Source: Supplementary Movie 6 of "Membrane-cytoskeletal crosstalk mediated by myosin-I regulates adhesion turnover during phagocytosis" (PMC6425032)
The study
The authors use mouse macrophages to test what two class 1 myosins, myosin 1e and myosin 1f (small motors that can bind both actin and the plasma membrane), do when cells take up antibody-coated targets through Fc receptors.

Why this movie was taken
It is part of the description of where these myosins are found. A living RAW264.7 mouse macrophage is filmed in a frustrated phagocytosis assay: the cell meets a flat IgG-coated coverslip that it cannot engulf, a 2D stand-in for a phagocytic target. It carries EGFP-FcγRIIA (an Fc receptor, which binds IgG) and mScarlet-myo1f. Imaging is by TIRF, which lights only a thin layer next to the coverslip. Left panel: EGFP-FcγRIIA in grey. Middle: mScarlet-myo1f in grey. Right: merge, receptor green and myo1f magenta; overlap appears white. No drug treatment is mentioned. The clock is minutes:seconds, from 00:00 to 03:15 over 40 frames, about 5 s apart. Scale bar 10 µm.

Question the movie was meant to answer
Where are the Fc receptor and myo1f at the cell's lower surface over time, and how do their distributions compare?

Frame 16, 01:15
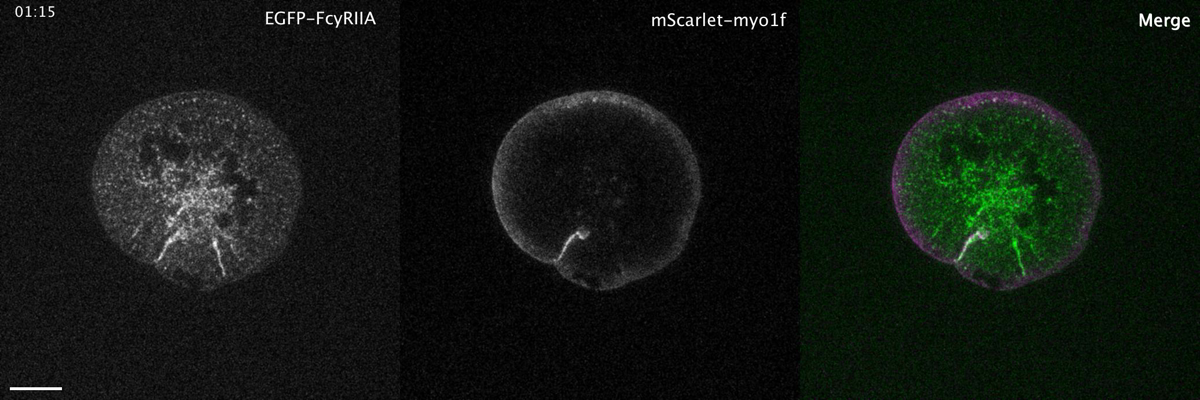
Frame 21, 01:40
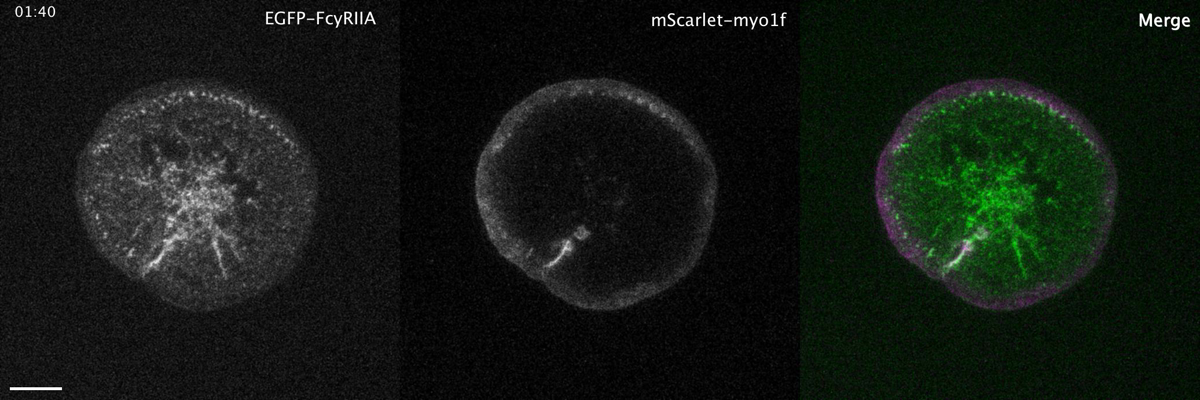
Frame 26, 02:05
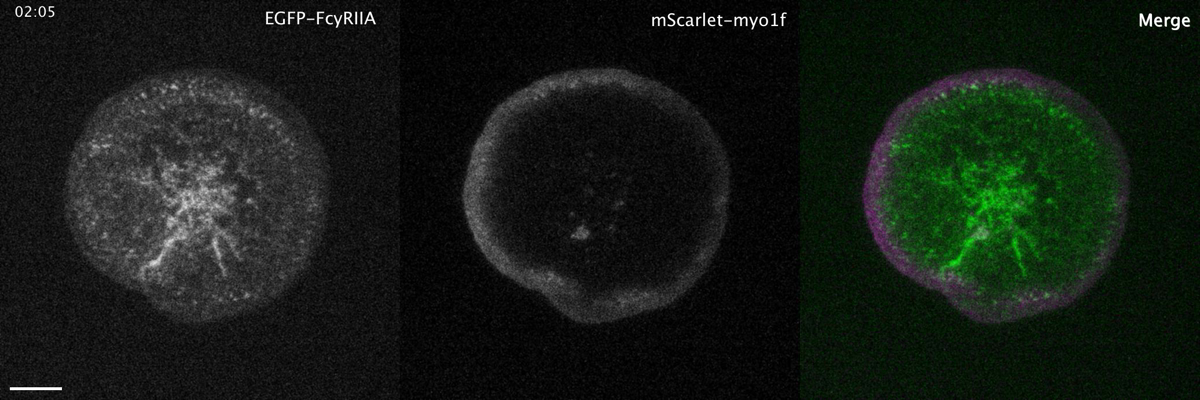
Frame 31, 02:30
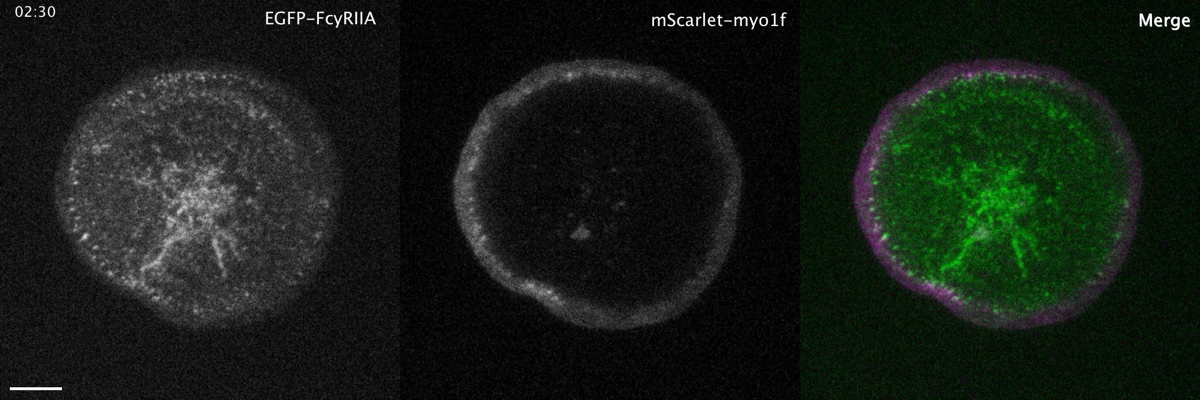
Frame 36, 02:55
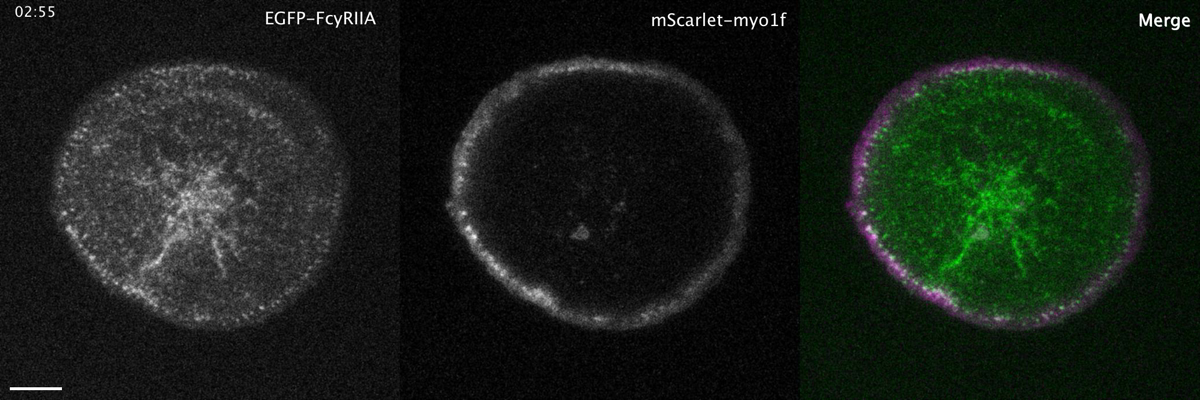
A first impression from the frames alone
Myo1f stays only briefly on receptor puncta while the front moves, but is retained once the front stalls. Seen: FcγRIIA puncta form near the margin with coincident myo1f and stay in place. Those the advancing front leaves behind lose myo1f within roughly 20-30 s but keep receptor. From about 03:00 the front is nearly still, and the flank puncta keep their myo1f to the end. Inference: distance from the active actin front, rather than a fixed clock in each punctum, controls myo1f release. The puncta may be podosome-like adhesions, receptor microclusters with local actin, or membrane buckles. Caveat: the stalled period lasts only about 15-20 s, close to the lifetime on moving puncta, so retention is suggestive and not proven.

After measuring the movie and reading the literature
Motor leaves receptor clusters once front passes
In one spreading macrophage, the motor myosin 1f sat on stationary antibody-receptor clusters for about 15-20 seconds while the cell front advanced, but stayed on 35 of 45 clusters or so for at least 25 seconds once the front stopped.

Cause is untested: actin is not imaged together with myosin 1f and the receptor, and no front was arrested on purpose. The full finding rests on one two-colour cell.

When a macrophage flattens onto antibody-coated glass, its Fc receptors gather into spots just inside the advancing edge. Here those spots stay where they form, while the band of myosin 1f moves outward over them. The first reader proposed that a spot loses its myosin when left behind and keeps it when the front stops.

The observation holds, more firmly than claimed. On the moving front, myosin contrast nears zero in 20-30 s; the receptor dims later and only partly. At 25 s, 16% of 110 earlier spots still carry myosin, against 78% of 45 spots born as the front stalled; the gap persists in the same sectors, at matched brightness and with a relative threshold. Because stalled spots are also late spots, I compared slow and fast sectors at the same birth time: slower still means longer (63 losses against 80 expected, z -3.1 to -3.8), though the late subset alone is weak under some settings.

A second cell with myosin only agrees in part. Its pooled speed effect is large but shrinks when matched for time, to roughly half a frame to just under one frame of 5 s, and is absent early. Time since contact is therefore a real contributor.

The interpretation is half right. A fixed timer alone is excluded in the two-colour cell. Edge distance is not sufficient: 22 stalled spots lost myosin with that distance unchanged. In Movie 7 the ring travels inward; 138 of 257 tracked spots were born more than 8 um inside the edge, with myosin, and spots lose it with little change in edge distance. Wave position fits best, but it is read from myosin itself, and ring-edge distance predicted loss worse than age or edge distance over the whole movie.

Much is expected. The source paper says the waves depolymerise at the rear and that these myosins mark their spots; it ties stalled waves to brighter actin in knockout cells. Its receptor-myosin figure and Supplementary Fig. 5 are stills. The nearest paper shows myosin 1E leaving integrin spots within 20-30 s while integrin stays. What remains new is modest: myosin 1f on Fc receptor clusters, with a dwell that lengthens as the front slows.

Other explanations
1. Time since contact (later spreading biochemistry, tension, slower actin turnover) lengthens dwell. About 50% as a contributor, 20% as the main cause. For: Movie 5 dwell rises with time in slow and fast sectors alike, 2.8 to 5.0 and 2.9 to 4.3 frames. Against as sole cause: time-matched speed effects in both cells.
2. Distance from the cell margin controls release (first reader). About 10%. For: contrast collapses past 4 um in Movie 6; a good hazard predictor there. Against: 22 stalled losses with unchanged margin distance; births in frames 31-33 (n=33) lose it over 25-35 s at 3.0-3.4 um; Movie 7.
3. A fixed clock in each punctum. Under 5% as sole control; likely as a minor part. For: age is about as good a predictor as margin distance. Against: 0.16 and 0.78 at the same age.
4. Optics or detection. About 3%. Against: total myo1f signal does not fall during the spreading, diffuse receptor behind the ring is not dimmer than in the outer ring, and brightness matching and a relative threshold agree.
5. Membrane folds. Under 10% for the ring puncta, which are discrete and stationary; no membrane marker was imaged, so not excluded.

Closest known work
Nearest: PMC3863413 (opened). Myosin 1E in spreading cells on fibronectin forms stationary actin-rich puncta behind the lamellipodial tip that turn over; its correlation with b3-integrin drops within 20-30 s while integrin stays. Same: stationary clusters, transient long-tailed myosin 1, receptor outlasts it, similar timing. Left as new: FcR clusters, myo1f, and dwell measured against front speed.
PMC6425032 (source, opened): colocalisation and wave-rear actin loss; stall-actin link in dKO.
PMC4789268 (opened): on lipid bilayers IgG signal in FcR clusters stays constant while BtkPH and actin are transient. Differs: mobile ligand, moving clusters, no myosin.
PMC3206032 (opened): F-actin falls before integrin in ventral waves. Differs: integrin, other cells.
PMC8585483 (opened): a few phagocytic teeth are left behind by the rim, most move with it. Differs: 3D, no receptor dwell.
PMC13142426 (preprint) and PMC12111861 (review), passages read: no such dwell measurement in those passages.

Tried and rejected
Margin distance as sole controller. Fixed clock alone. Brightness selection, absolute threshold, channel misregistration. Repeated frames. Pooled Movie 5 speed tertiles were too generous: time matching shrank the effect and removed it in early spreading. Ring-edge distance as a whole-movie predictor was weaker than age or margin distance (-412.7), best only in the stall (-98.1 against -111.1 and -112.5), and is partly circular; not used as proof.

